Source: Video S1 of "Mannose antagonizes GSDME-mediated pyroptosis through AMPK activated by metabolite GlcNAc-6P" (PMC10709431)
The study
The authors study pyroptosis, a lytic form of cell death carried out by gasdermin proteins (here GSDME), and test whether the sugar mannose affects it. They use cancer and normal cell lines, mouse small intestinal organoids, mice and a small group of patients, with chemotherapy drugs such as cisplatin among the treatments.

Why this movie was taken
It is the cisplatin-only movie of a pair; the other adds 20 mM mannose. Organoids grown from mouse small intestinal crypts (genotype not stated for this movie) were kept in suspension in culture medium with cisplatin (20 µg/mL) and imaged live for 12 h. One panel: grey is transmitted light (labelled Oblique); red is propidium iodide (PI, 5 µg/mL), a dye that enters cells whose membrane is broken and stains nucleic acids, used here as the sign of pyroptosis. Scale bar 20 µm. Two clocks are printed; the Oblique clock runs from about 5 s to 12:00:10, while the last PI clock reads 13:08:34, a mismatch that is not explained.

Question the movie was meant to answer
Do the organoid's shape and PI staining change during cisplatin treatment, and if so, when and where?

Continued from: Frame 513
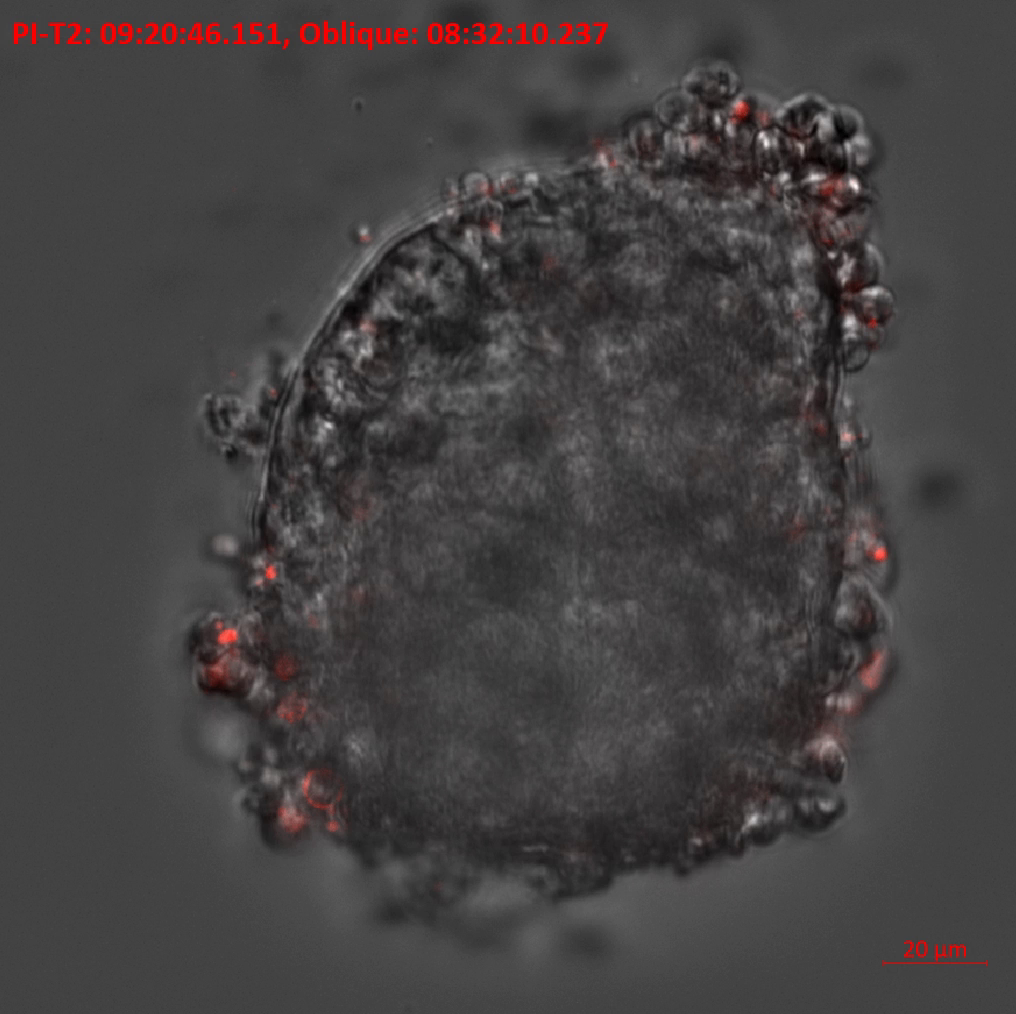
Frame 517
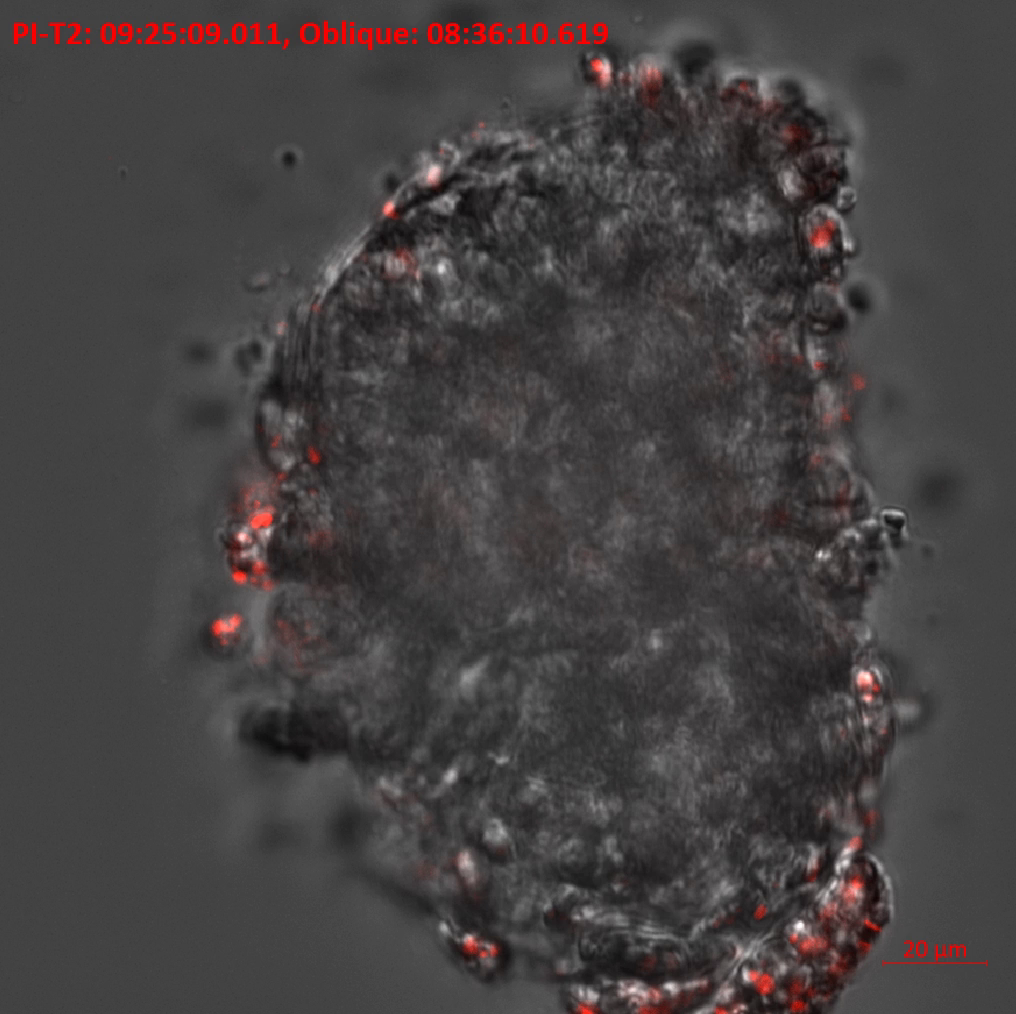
The organoid is rolling, and the turn exposes a heavily damaged region at its base that earlier views had hidden. Within two minutes, a curved band of tissue at least 60 µm long and about 15 µm thick appears beneath the body, already studded with PI-positive nuclei or fragments. Dozens of cells turning leaky together that fast is unlikely, and the blurred material under the base beforehand was probably this band out of focus. It may be a collapsed bud or a compacted layer of shed cells. Sudden release of dead cells from the lumen is possible, but no opening is visible. The apparent lengthening, now beyond the field, is therefore probably reorientation rather than swelling.

On the lower flank, clustered PI spots about 3 µm wide suggest fragmented nuclei, consistent with apoptosis before membrane rupture. The core still shows little PI, but my earlier judgement that death was limited to a thin rim covered only the visible side and underestimated the damage.

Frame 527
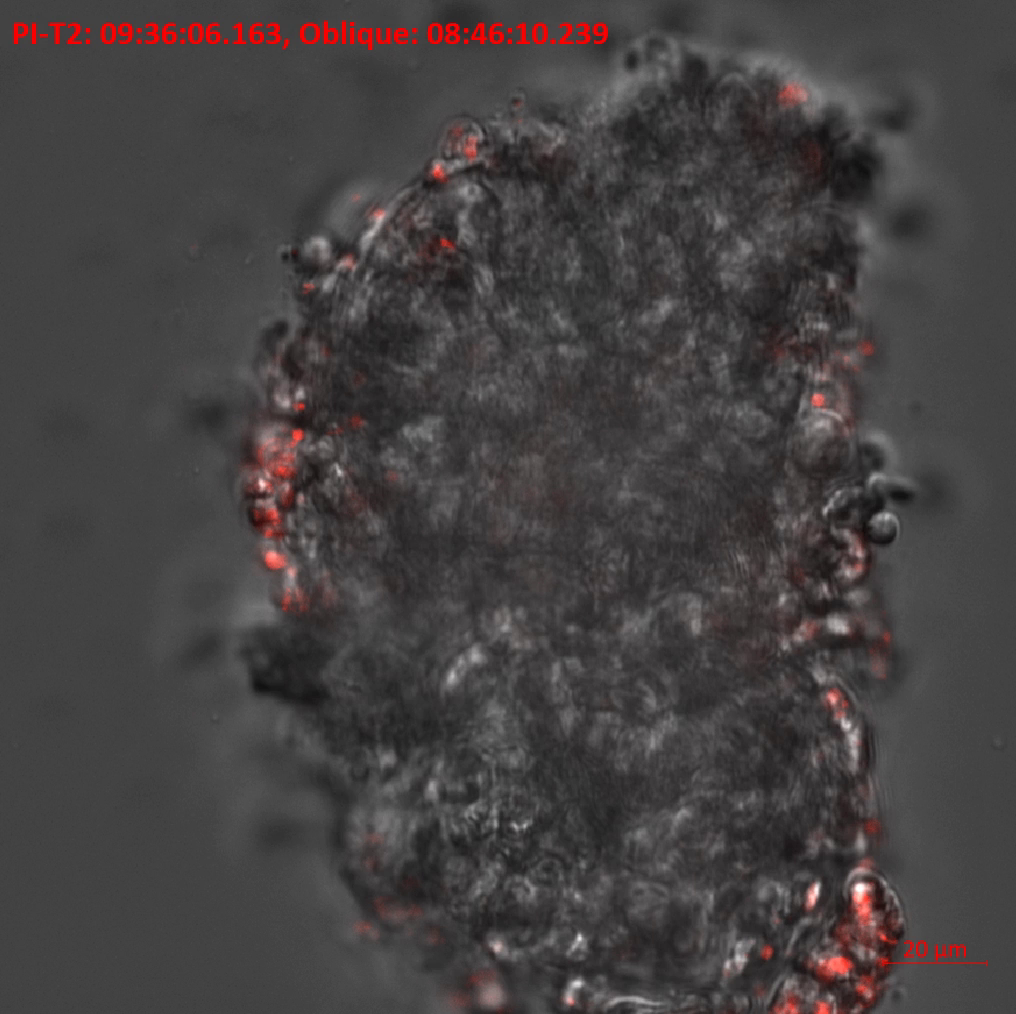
Dead and dying cells keep accumulating around a core that stays PI-poor, but over these ten minutes the organoid's rolling still accounts for most of the change. Tip PI spots dim as the tip blurs, while the basal band slips partly out of view, so neither loss means recovery or clearance. On the body flank, the PI-marked cluster fills out into a chain about 35 µm long. Part of that length comes from a separate leaky body that now lies against it, which suggests altered viewing angle as well as possible new ruptures.

On the upper shoulder, a rounded body about 7-8 µm across with PI inside becomes distinct by 8 h 44 min, near dark rounded neighbours. This again shows intact-looking and leaky bodies side by side. On the opposite lower flank, PI-marked fragments persist beneath a thin, smooth edge, so some dead material may remain within the wall; my description of shedding outside a PI-free boundary was too simple. The core's low PI may reflect surviving cells, limited dye access, or depth.

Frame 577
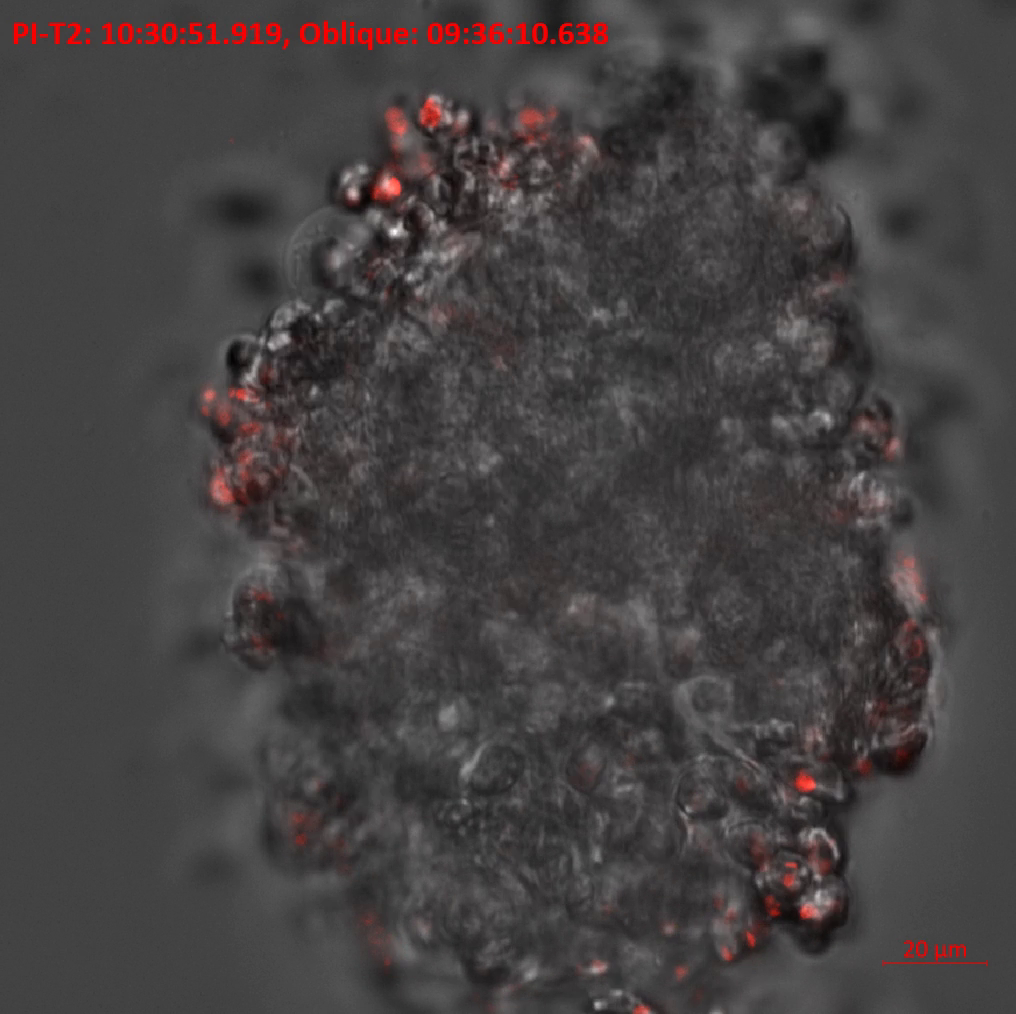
The epithelial surface is breaking up into individual rounded cells, some intact to PI and others already leaky. On the upper shoulder, PI-marked bodies begin to project from the thin edge by about 9 h 4 min on the Oblique clock, and by 9 h 36 min they form a loose cluster with dark neighbours. On the lower flank, the smooth edge gives way to rounded cells between 9 h 4 min and 9 h 12 min. Continued rolling carries structures around the rim, so some of this damage may be newly exposed: the chain on the body flank shrinks to under 20 µm by 9 h and is near 30 µm again at 9 h 36 min, which no recovery of dead cells could explain. Loosening at two sites still suggests that cell-cell adhesion is failing.

One body in the basal cluster, about 10 µm across, holds several small PI pieces, probably a fragmented nucleus in a cell that later lysed. Beside the shoulder cluster, a pale, thin-walled bubble roughly 15 µm wide resembles the ballooning seen in pyroptotic cells elsewhere, although necrosis can also produce it. The core stays PI-poor, and the basal band's retreat supports reorientation rather than swelling.

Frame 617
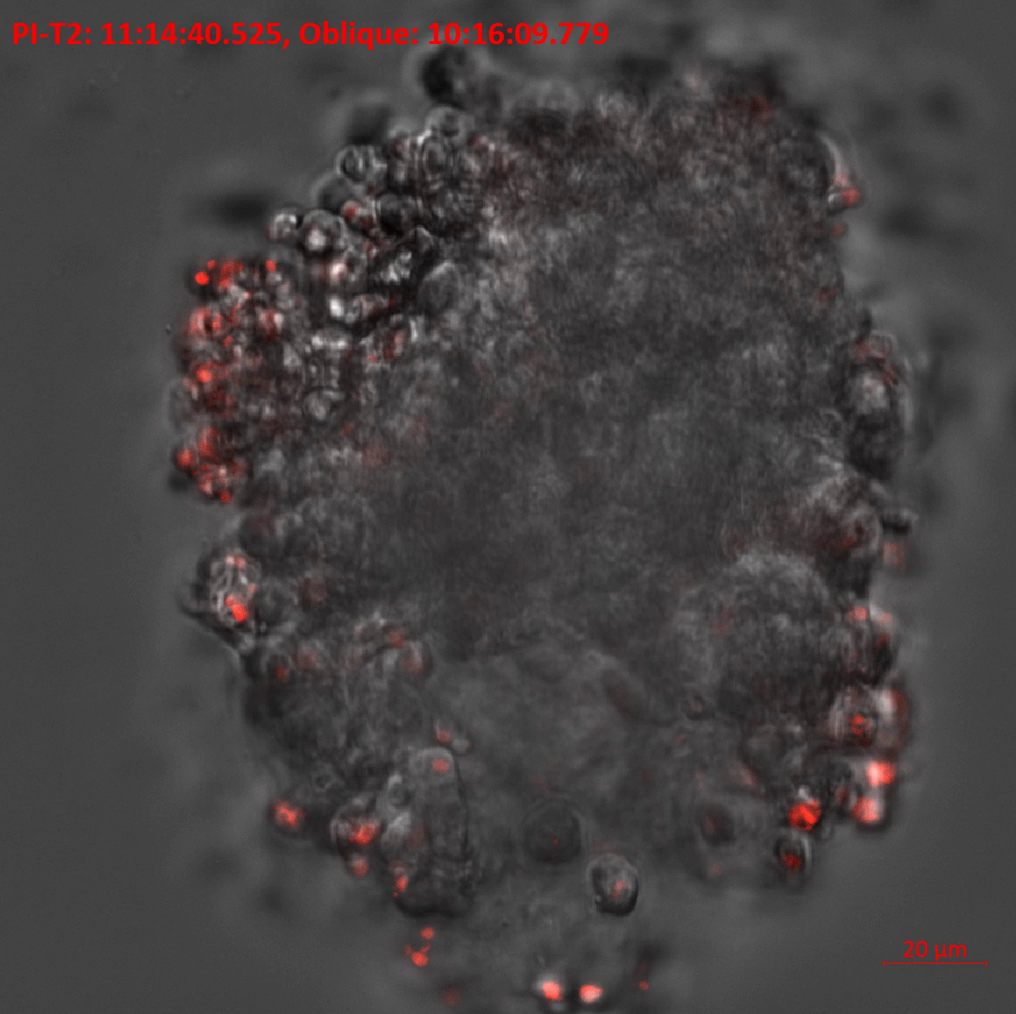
Membrane rupture is probably spreading through the loose cells at the organoid's surface, clearest where dying cells have piled up along the body flank. The PI-marked chain there lengthens from about 30 µm to about 50 µm and becomes a layer some 15 µm thick, packed with small bright pieces. Those pieces again suggest nuclei that fragmented before or as the membrane failed. The marked area more than doubles, but it wavers until about 10 h 8 min on the Oblique clock and takes its steepest step in the next four minutes. Rolling therefore probably brings marked cells round the rim, alongside some new lysis.

On the opposite lower flank, a pair of nucleus-sized PI bodies, each about 5 µm, stands out by 9 h 44 min and persists throughout, so this is not a brief focus effect. Separate rounded cells about 8-10 µm across, some holding PI, lie near the base, fitting continued detachment.

The thin-walled bubble is still visible near 9 h 48 min but not by 10 h 4 min, through collapse or loss of focus. Dark rounded cells replace PI-marked ones on the shoulder, which indicates turning, not recovery. The visible outline holds its size, although part of the base may lie outside the field, and the core stays PI-poor.

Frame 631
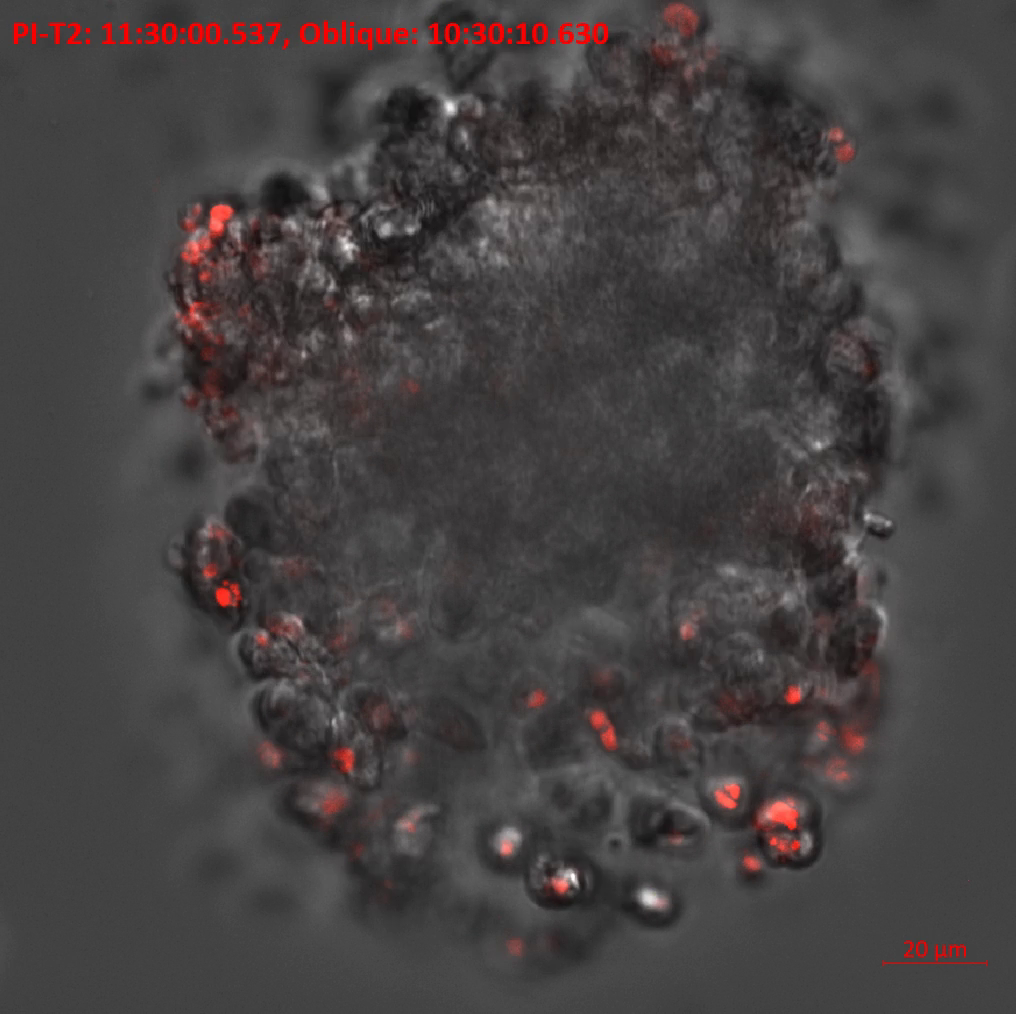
The organoid's base now looks less like a sealed epithelium and more like a loose collection of dead and dying cells. Most of the change comes within four minutes, by 10 h 20 min on the Oblique clock, as structures shift together around the rim, so rolling has probably exposed earlier damage rather than many cells lysing at once.

The detached cells keep PI in separate pieces rather than one smooth nucleus. Two touching cells or fragments, together about 13 µm long, hold a compact patch and several smaller dots through 10 h 30 min, fitting nuclear fragmentation before or around lysis. Such fragmentation is typical of caspase-driven death, which can end in GSDME pores or ordinary late apoptosis.

An elongated PI pair about 8 µm long persists from 10 h 18 min inside the lower outline, with other spots nearby, so the PI-poor core no longer reaches the base in this view. The flank chain's lower half dims and PI-marked bodies enter at the tip, again probably through turning.

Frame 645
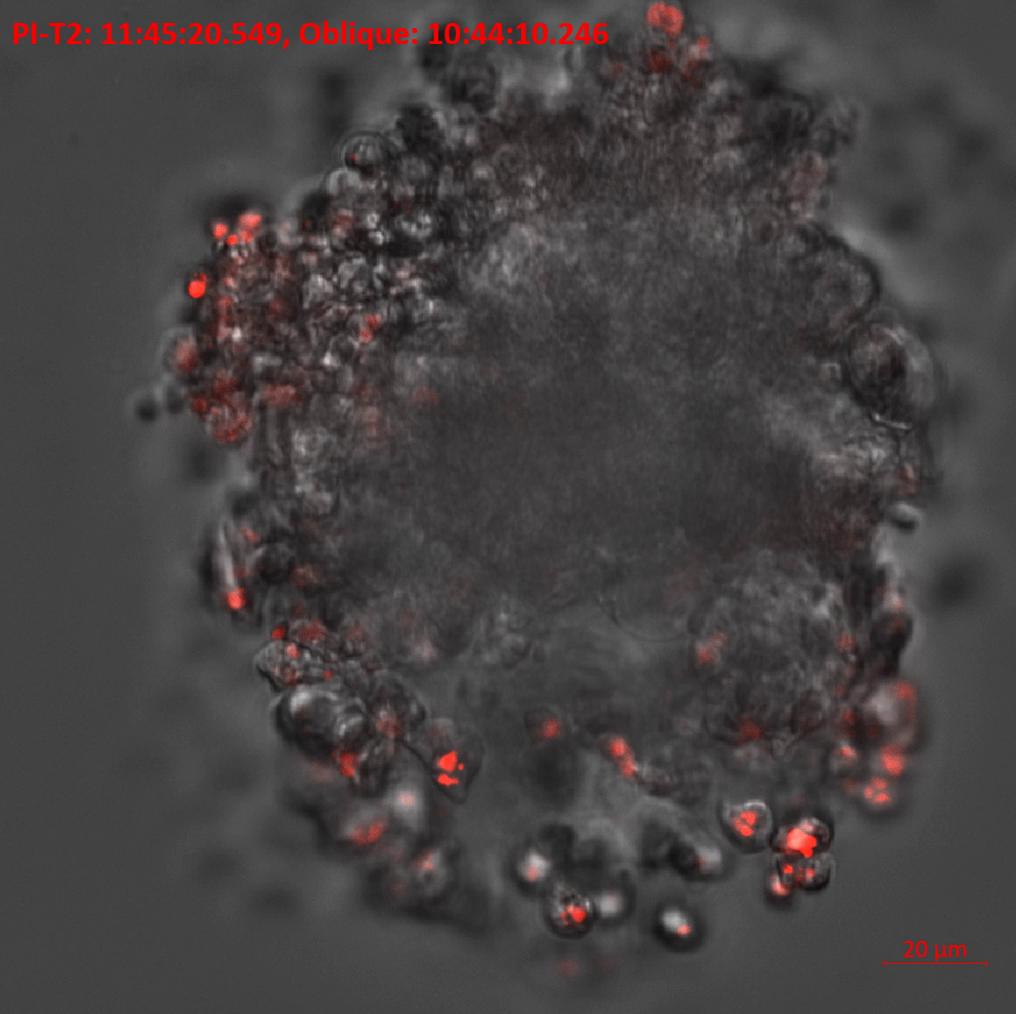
The remains at the base change little in this interval, and the clearest apparent rupture there may be only a change of focus. A tapered body inside the lower flank shows little or no PI at first and is faint at 10 h 40 min on the Oblique clock, then holds bright, separate pieces across about 6 µm by 10 h 44 min. Its outline sharpens at the same moment, so it is probably an already leaky cell coming into focus, although neighbouring spots do not brighten with it and new leakage remains possible. The pieces again suggest that the nucleus fragmented before or around rupture.

On the opposite flank, a granular body about 10 µm across, with faint PI at its rim, gains a thin-walled bulge from about 10 h 40 min. The whole reaches some 15-20 µm, and the bulge is largely without PI. It could be a cell swelling osmotically during pore formation, a nucleus-free bleb, or a structure rolled into view.

The upper shoulder now resolves into grape-like rounded bodies, mostly dark, consistent with lost cohesion. At the base, the two touching bodies separate more clearly.

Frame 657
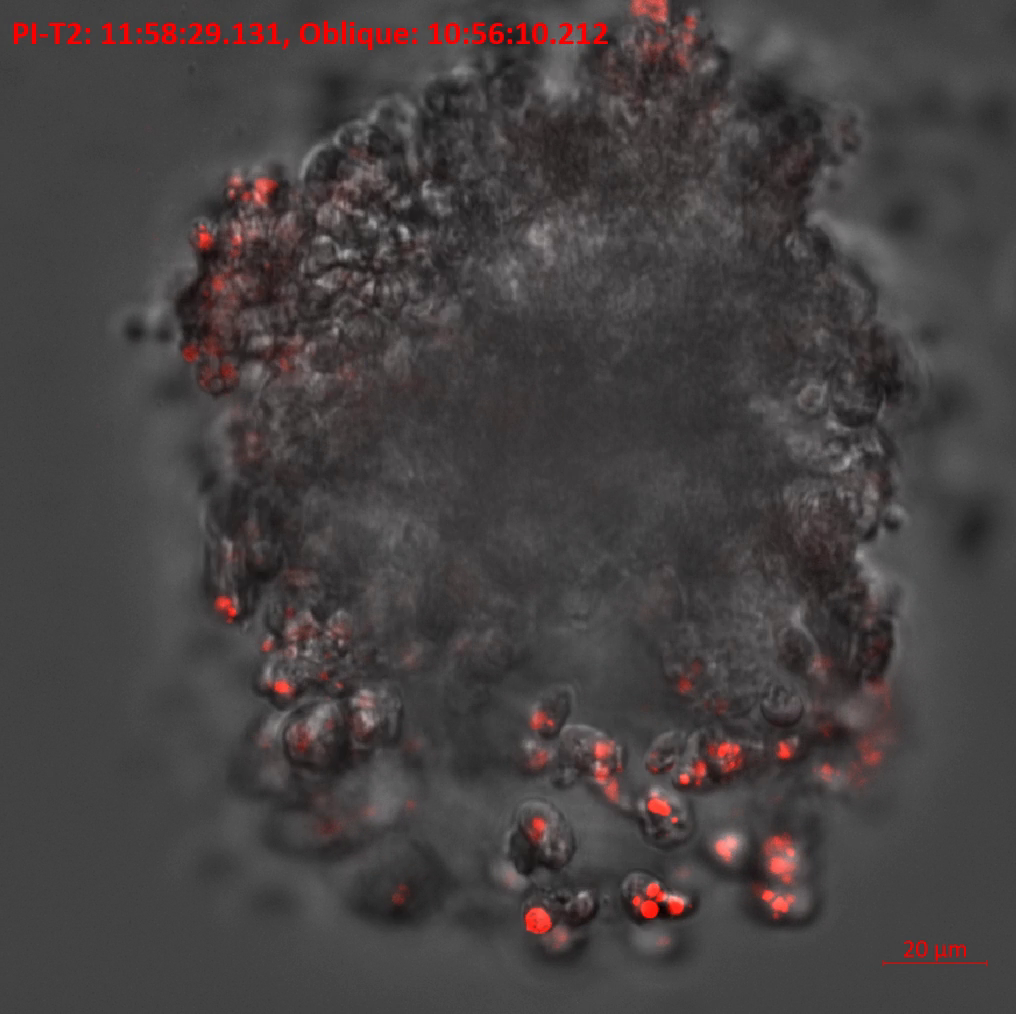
The detached cells at the base show again that nuclei break up inside cells whose outline survives. One rounded cell, about 9-10 µm across, is already sharply outlined with little PI at 10 h 48 min on the Oblique clock, then holds bright pieces from 10 h 50 min onward. Its neighbours follow in turn: a dark, sharp-edged pair near the bottom gains several PI pieces between 10 h 52 min and 10 h 56 min, and a smooth disc about 5 µm across, probably a whole condensed nucleus, appears beside it.

Successive lysis would look like this, but older basal bodies blur at the same time, so the focal plane may simply be reaching nuclei in already leaky cells. The tapered body dims and is lost by 10 h 50 min, which fits a cell that only passed through focus.

The thin-walled bulge on the flank disappears by about 10 h 52 min without leaving bright PI, through collapse or turning, while a rounded body remains near its place. The core stays PI-poor.

